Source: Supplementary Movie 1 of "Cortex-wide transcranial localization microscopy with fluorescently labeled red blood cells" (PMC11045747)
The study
The authors inject mice with a small fraction of red blood cells stained with the deep-red membrane dye DiD, film them with a fast widefield fluorescence camera, and localize and track single cells to map vessels and blood flow in the cortex.

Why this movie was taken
It follows blood flow in different vessel types during sensory stimulation. An anaesthetised C57BL/6 mouse with a cranial window received electrical pulses (4 Hz, 8 s per cycle, 12 cycles) to the right hindpaw. The movie opens with a title card. Left: map of the vessels; colour gives fractional velocity change (0 to 30%), time in seconds above, scale bar 0.5 mm. Right: velocity change (left column) and vessel diameter change (right column) in ROIs 1 to 3; faint lines are probably single cycles and black their average. The shaded band is 0 to about 8 s, matching the stimulation; the green line apparently marks current time. Maps were reconstructed at 1 per second. The ROIs are probably an artery, a vein and a capillary, but the frames do not say which is which.

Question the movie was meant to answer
Do flow velocity and vessel diameter change around hindpaw stimulation, and if so where, when and in which vessels?

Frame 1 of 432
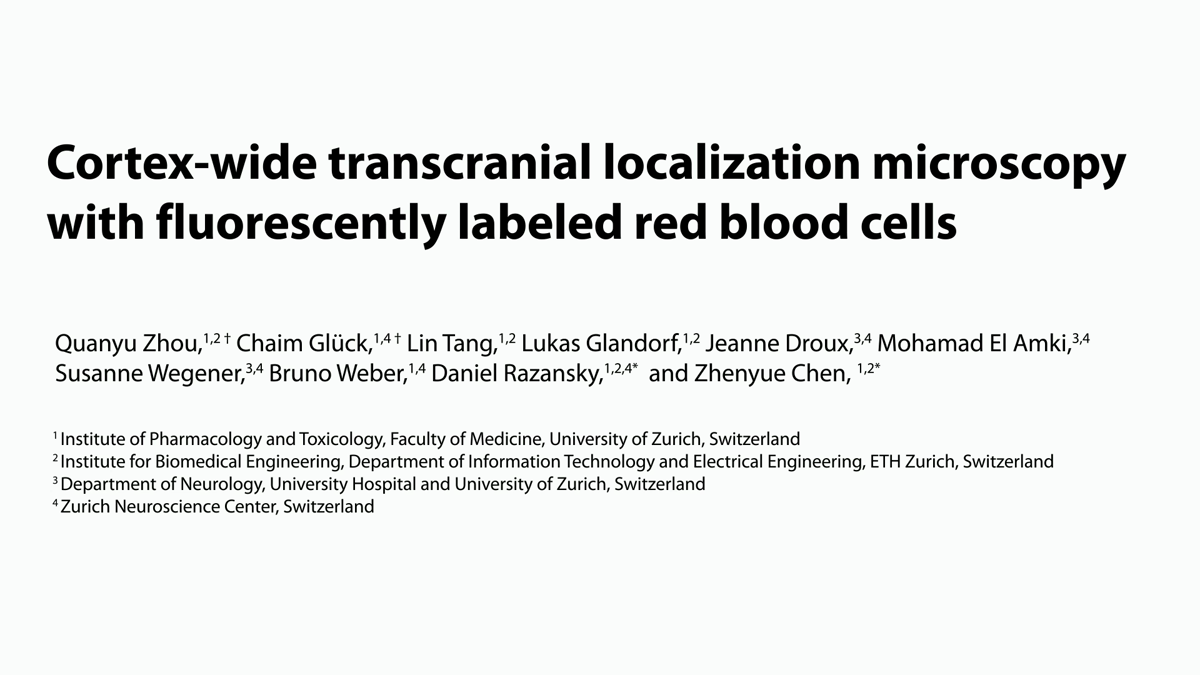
The system is the blood supply of the mouse cortex. Pial arteries spread over the brain surface and send arterioles down into the tissue, capillaries exchange oxygen and glucose there, and venules return the blood to surface veins. Neurons store little fuel, so local activity must recruit flow. In other work on rodent somatosensory cortex, active neurons, astrocytes and endothelium signal through nitric oxide, prostaglandins, potassium and other routes, and arteriolar smooth muscle relaxes within about a second. Resistance falls steeply as arterioles widen, so red cells move faster through the capillaries and veins downstream, even where those vessels barely change calibre.

Here, a sparse population of DiD-stained red cells acts as flow tracers: their tracked paths give velocity and help outline the vessels. Hindpaw pulses should drive the contralateral hindlimb cortex through the thalamus, testing whether velocity and diameter rise together or separately in different vessels. Anaesthesia may alter the size and timing of that coupling, and averaging 12 cycles should favour responses locked to the stimulus.

The cortex's present state cannot be judged, because this frame is only the title card and shows no vessels or traces; resting flow and any response remain to be seen.

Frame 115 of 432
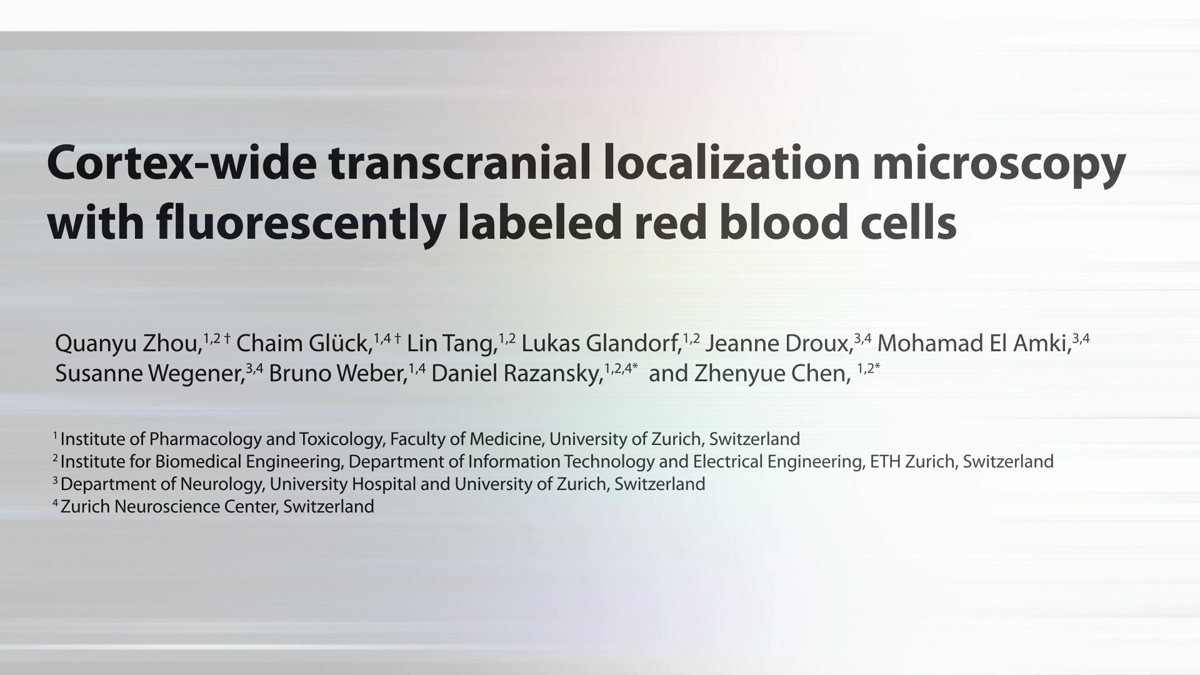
The cortical circulation is still out of view: the title card persists and only begins to dissolve, and the streaks sweeping across it are a video transition, not red cells moving through vessels. No velocity, diameter or stimulus response can be read from this interval, and the time spent on the card is not experimental time.

When the vessels appear, the pre-stimulus baseline will matter first, because every later change is expressed as a fraction of it. Velocity and diameter then need to be read together. In a single vessel, volume flow scales with mean velocity times cross-sectional area, so an artery that widens by a few per cent while its red cells also speed up carries more blood than either measure alone suggests. A vein whose cells speed up at constant calibre would more likely be passing on flow released by dilation upstream.

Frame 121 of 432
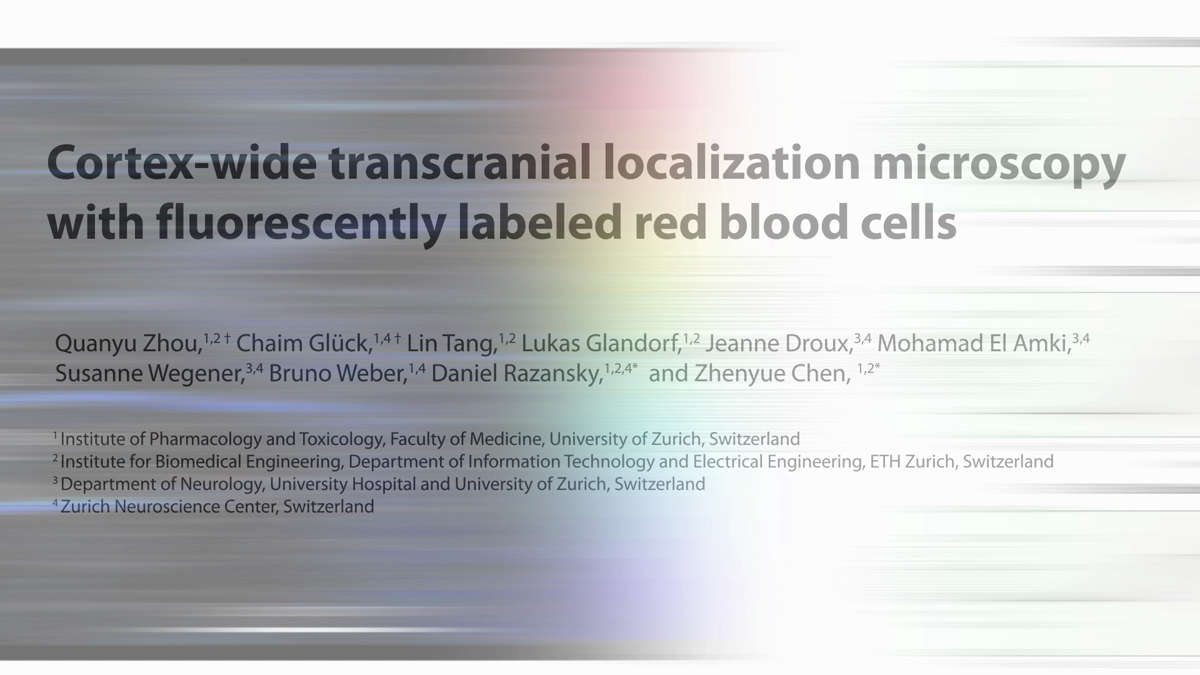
The cortical vessels still cannot be read, so nothing can be said about how they behaved over this interval. The title card is giving way to the vessel map and plots, but the transition smears them until no single artery, vein or capillary can be followed; the brighter streaks are part of that smear and do not mean that red cells have sped up or that stimulation has begun.

Once the vessels resolve, the order of events will be informative. If arteriolar relaxation drives the response, arterial diameter and velocity should change first, with capillary and venous velocity following closely because pressure changes travel through the network much faster than the red cells themselves. With maps made once per second, that lag may be too short to separate, so differences in size and in recovery may distinguish the vessels better than their onset.

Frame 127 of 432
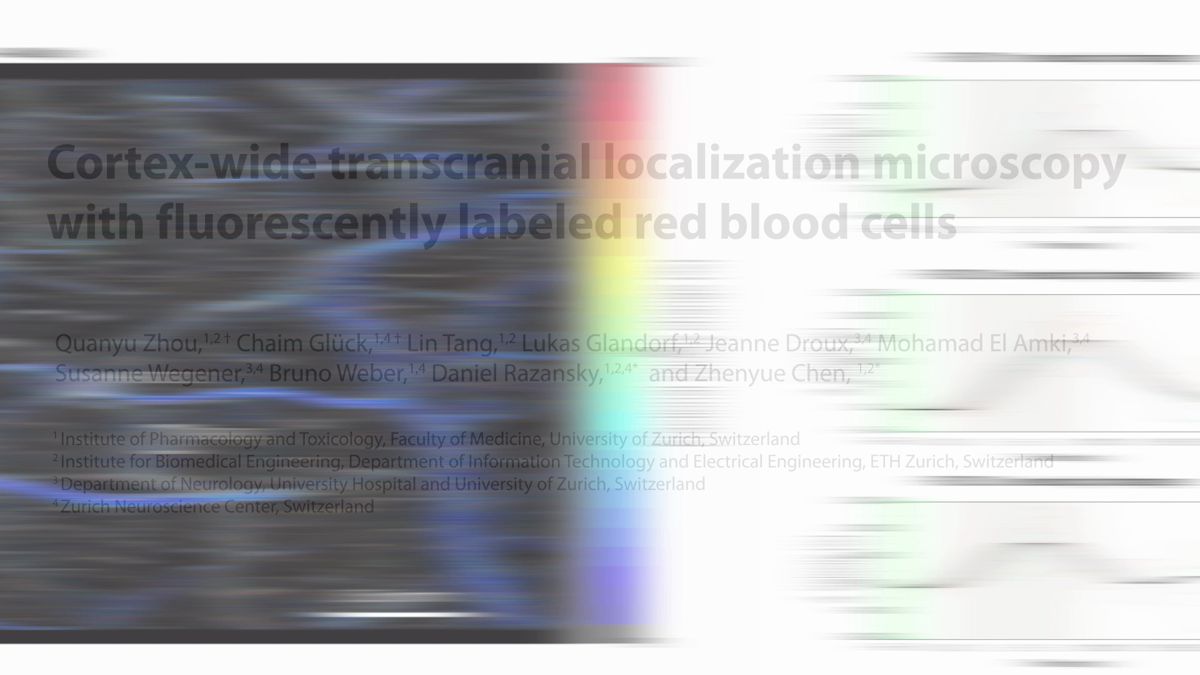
The cortical vascular network is coming into view, apparently near its resting state: the larger branching vessels, though still smeared by the transition, sit mostly at the low end of the velocity-change scale. That means their red cells are moving close to baseline speed, not that flow is slow. Resting arteriolar tone, set by partly contracted smooth muscle, probably holds supply steady here, leaving room to dilate when neurons fire. The smear hides the clock and the curves' axes, so this state cannot yet be placed in time relative to the stimulus.

The plots already show the whole cycle, and a hump rises and falls in each of the three rows. This hints at a transient response in all three ROIs, but I cannot yet tell velocity from diameter or compare amplitudes. The humps are precomputed averages, so no vessel is responding at this moment.

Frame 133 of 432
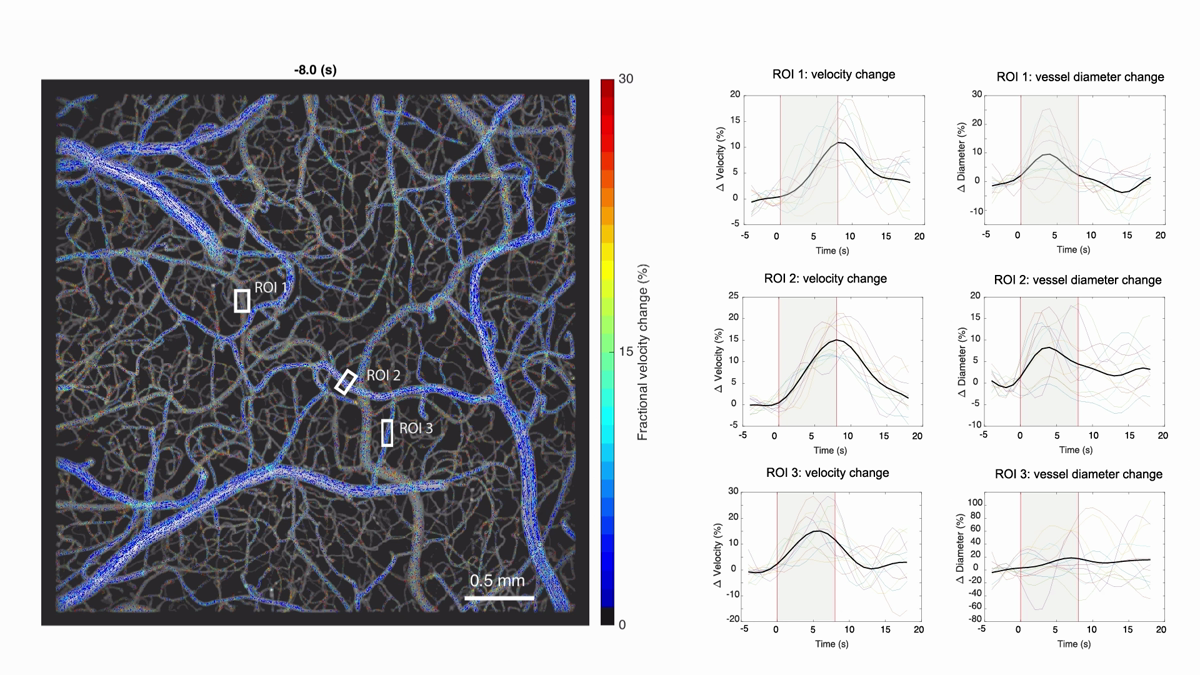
The cortical network is now resolved and at rest: the clock reads -8.0 s, and red cells in the large surface vessels show only small fractional changes. Scattered high values in the finest vessels probably reflect sparse tracked cells rather than local hyperaemia, and the zero-based scale cannot show slowing.

The averaged traces show what the stimulus will evoke. In ROIs 1 and 2, diameter rises about 8 to 10% and peaks near 4 s, but velocity peaks near 8 s at about 11 and 15%. The vessels are therefore already narrowing while their red cells still accelerate. Smooth-muscle tone is probably returning there while low resistance elsewhere keeps flow high, so the same blood moves faster through a smaller lumen. This revises my expectation that diameter and velocity would change together in an artery.

ROI 3 velocity rises about 15% and peaks earlier, near 6 s; its diameter cycles scatter too widely to establish dilation.

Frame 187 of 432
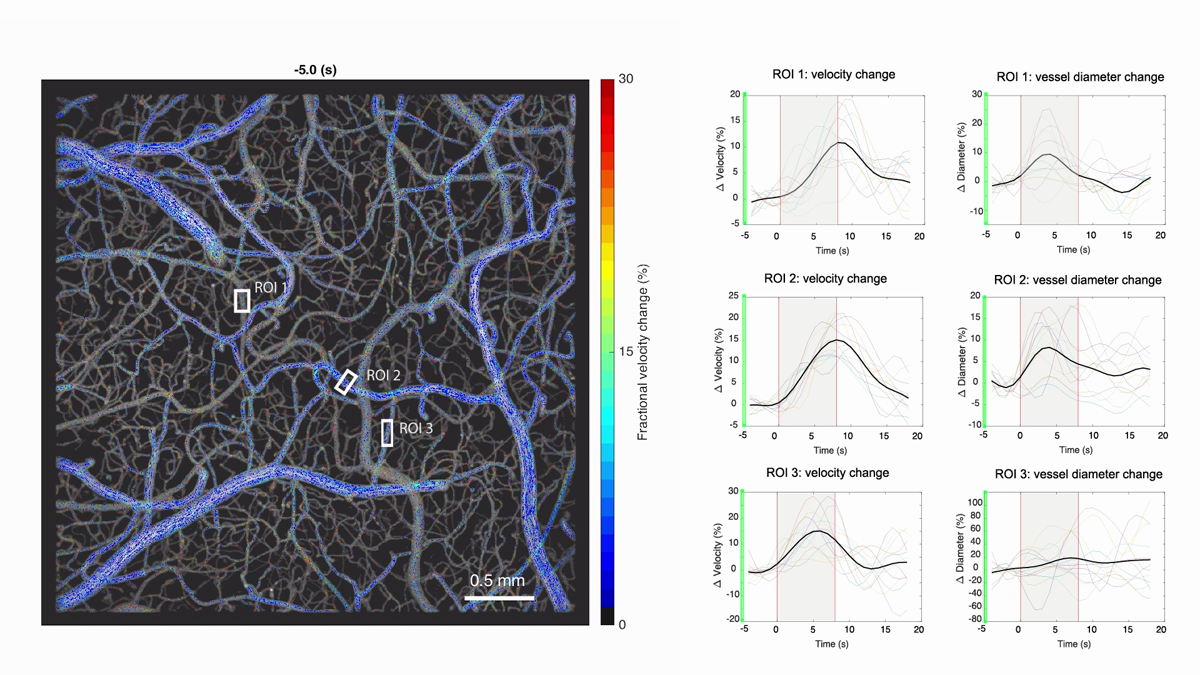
The cortical circulation stays at rest while the clock advances from -8.0 to -5.0 s, and no vessel shows a sustained change in red-cell speed. Cells in the broad surface trunks and in the vessels at ROIs 2 and 3 stay close to baseline velocity. Small shifts do occur along whole vessels: less of both broad trunks and the ROI 2 vessel reads above baseline at -7 or -6 s, and more of it again at -5 s. Because separate vessels drift together, these changes may be a shared fluctuation in resting flow, such as slow vasomotion or a systemic drift, as well as tracking noise. Their size is only a per cent or two, and the zero-based scale hides slowing, so they set a floor below which later changes should not be trusted.

This baseline may not be fully recovered rest. The averaged traces end near 18 s with ROI 1 velocity and ROI 2 diameter still about 3% up, so a little of one response might carry into the next cycle.

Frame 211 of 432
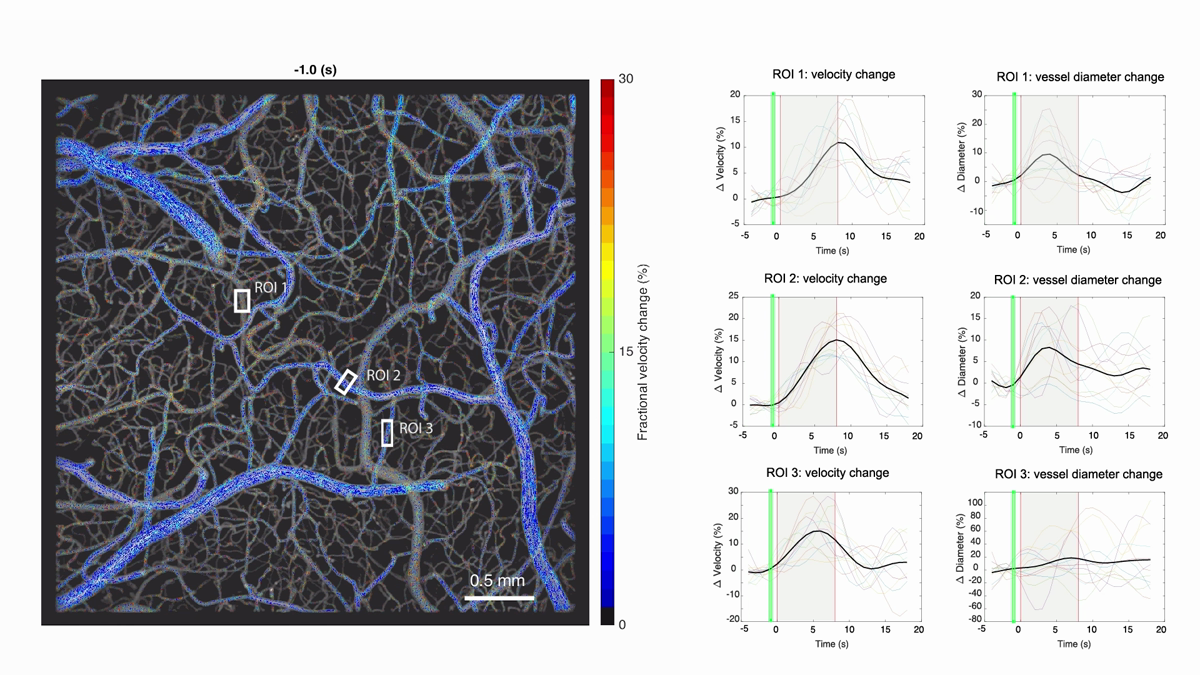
The cortical circulation is still essentially at rest one second before the hindpaw pulses, but a small shared fluctuation is visible. At -1.0 s red cells along both broad trunks, and in several thinner surface branches far from them, read a per cent or so faster than at -2.0 s, while the ROI 2 vessel stays near baseline. A shift this even along vessels millimetres apart is unlikely to be uneven sampling of labelled cells alone; a slow spontaneous change in tone or a systemic drift could produce it. Coming before the pulses, it is not recruitment by the stimulus, and it warns that changes of this size in the trunks mean little on their own.

The averaged curves also turn slightly early: ROI 3 velocity and ROI 2 diameter are already climbing from small dips just before time zero. A stimulus-evoked response cannot precede its stimulus, and anticipation is unlikely under anaesthesia, so smoothing of the curves in time probably draws the onset forward. Sub-second onset differences between vessels therefore should not be read as the order in which they respond.

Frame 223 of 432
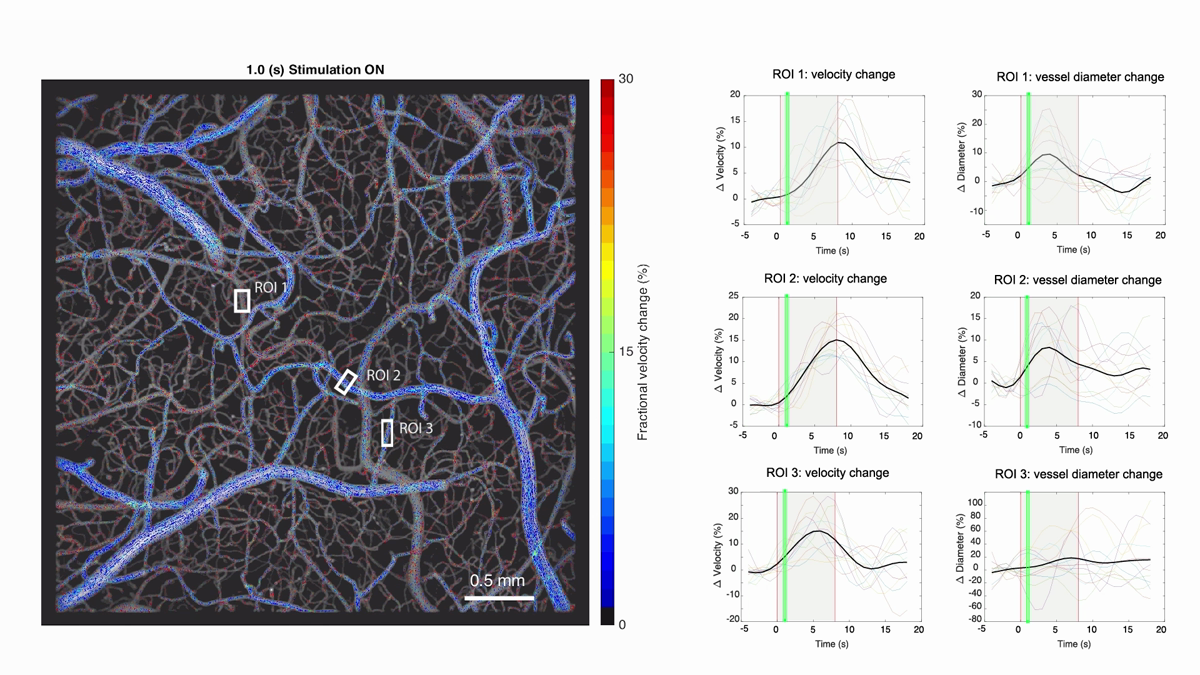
The cortical circulation is entering its evoked response. Hindpaw pulses begin at 0 s, and about four have been delivered by 1.0 s, enough for thalamic input to excite hindlimb cortex. In the averaged traces at 1 s, ROIs 1 and 2 have already widened by about 4 to 5%, while their velocities are up only about 1 to 2%. Since area scales with diameter squared, that widening alone would raise flow by roughly 9 to 10%. Early arteriolar relaxation could widen an artery directly and a vein only by passive filling; with neither ROI identified, and with smoothing in time, the cause and exact onset stay open. ROI 3 red cells are already about 5% faster without clear dilation, as expected of a vessel fed by falling upstream resistance.

The map shows no focal hyperaemia yet: the large trunks stay near baseline. Very high values speckle the finest vessels across the whole field between one map and the next, without continuous paths. A capillary response would be expected to build up and follow branches, so this abrupt, even step more likely comes from how the maps are built from sparse cells than from the vessels.

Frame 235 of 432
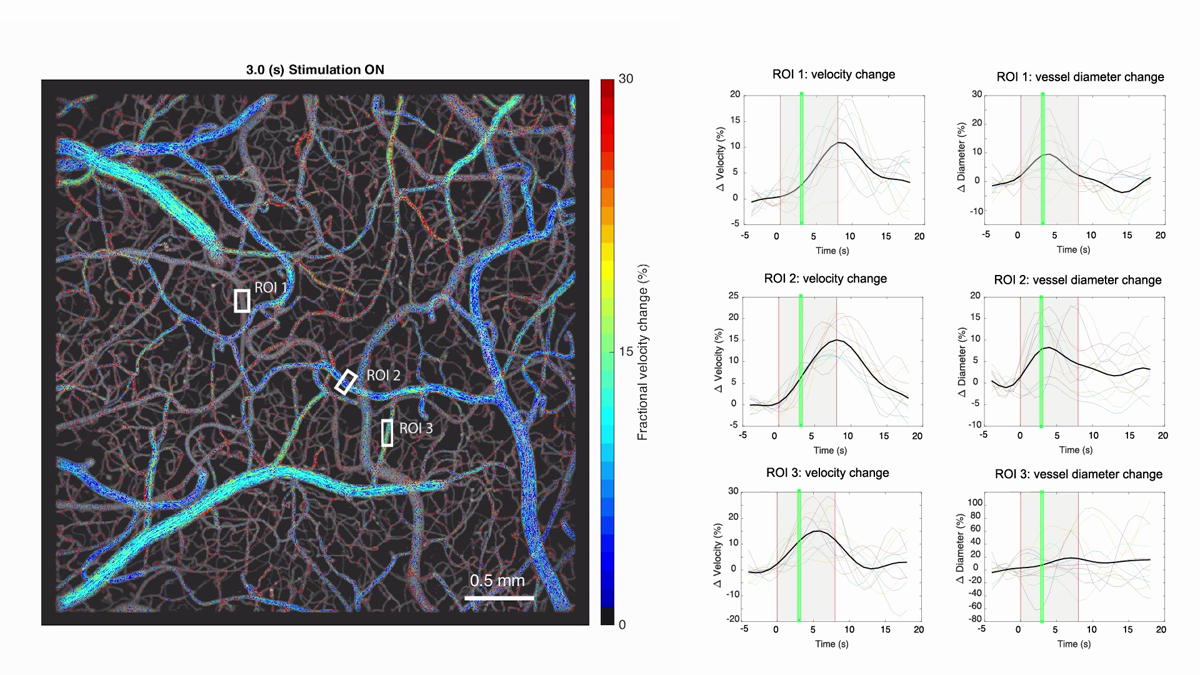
The cortex is now in full functional hyperaemia, recruited branch by branch. At 2.0 s red cells in the two broad trunks, one above ROI 1 and one below ROI 3, had sped up only slightly; by 3.0 s they are roughly 10% faster. Cells in the branch running from near ROI 2 to the lower trunk, and in ROI 3, are faster by about 10 to 15%. A surface vessel near the field's far edge has also risen to about 12%. These rises run continuously along vessels, unlike the earlier flicker, and a few thin branches now share them, though most capillary speckle remains uninterpretable.

The large trunk beyond ROI 2 stays within a few per cent of baseline, which argues against a uniform blood-pressure surge. However, responding vessels lie millimetres apart, so a systemic contribution cannot be excluded.

ROIs 1 and 2 are already near peak diameter, about 8 to 9% wider, while velocity is up only about 3% and 6%. Together these suggest local flow gains of 20 to 25%, most of it from widening. Arteriolar relaxation probably starts this; the trunks may be draining or supplying the active tissue.

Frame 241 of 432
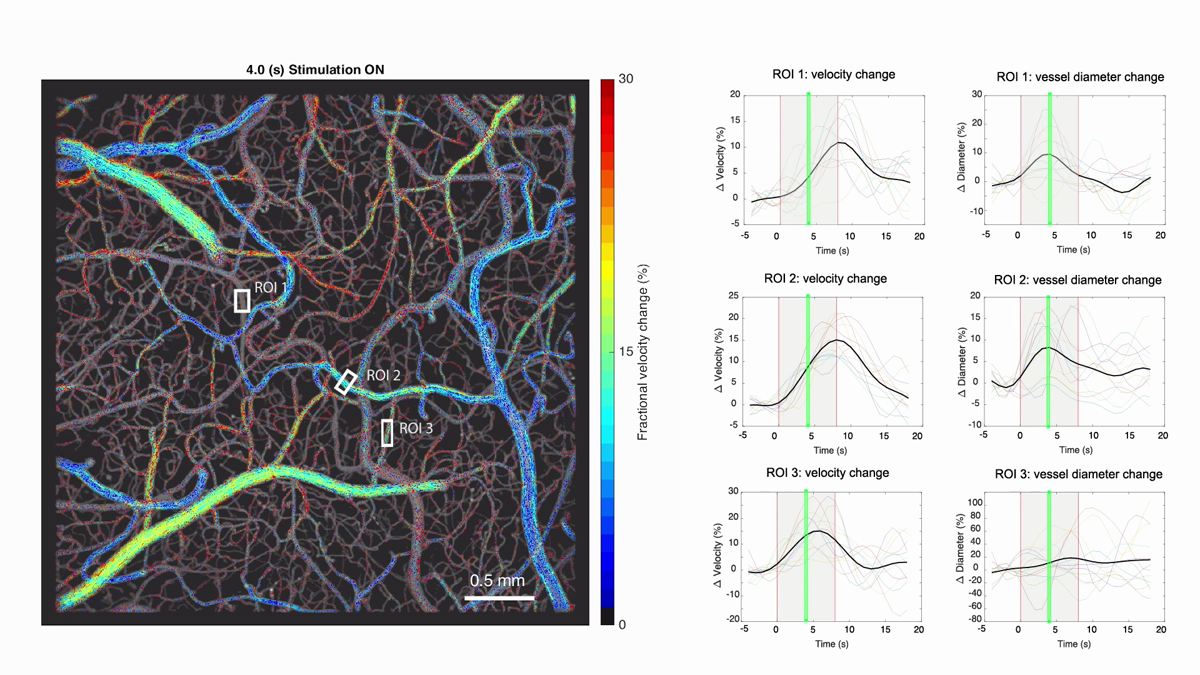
Hyperaemia is deepening while dilation levels off. From 3.0 to 4.0 s, red cells in the two broad trunks go from about 10% to roughly 14 to 17% faster. Thin branches joining them now reach 20% or more along unbroken paths, so some of the fine-vessel signal I had treated with caution is real recruitment. Such branches, and a surface vessel near 17% at the far edge, are spread over much of the field, so no single focus stands out. The lower trunk speeds up most beyond its junction with the fast branch from near ROI 2, as expected if that branch contributes to or draws on its flow.

The ROI 2 vessel accelerates less, to about 9% in its trace, and the looping arcade that passes ROI 1 reaches only about 8%. Diameters in ROIs 1 and 2 are at their peak. Vessels that widen can carry extra blood with little added speed, whereas veins of steadier calibre must pass it faster, so the trunks, joined by many thin fast branches, are probably draining veins, though their diameters are not plotted. The far trunk beyond ROI 2 still lags, keeping the response uneven.

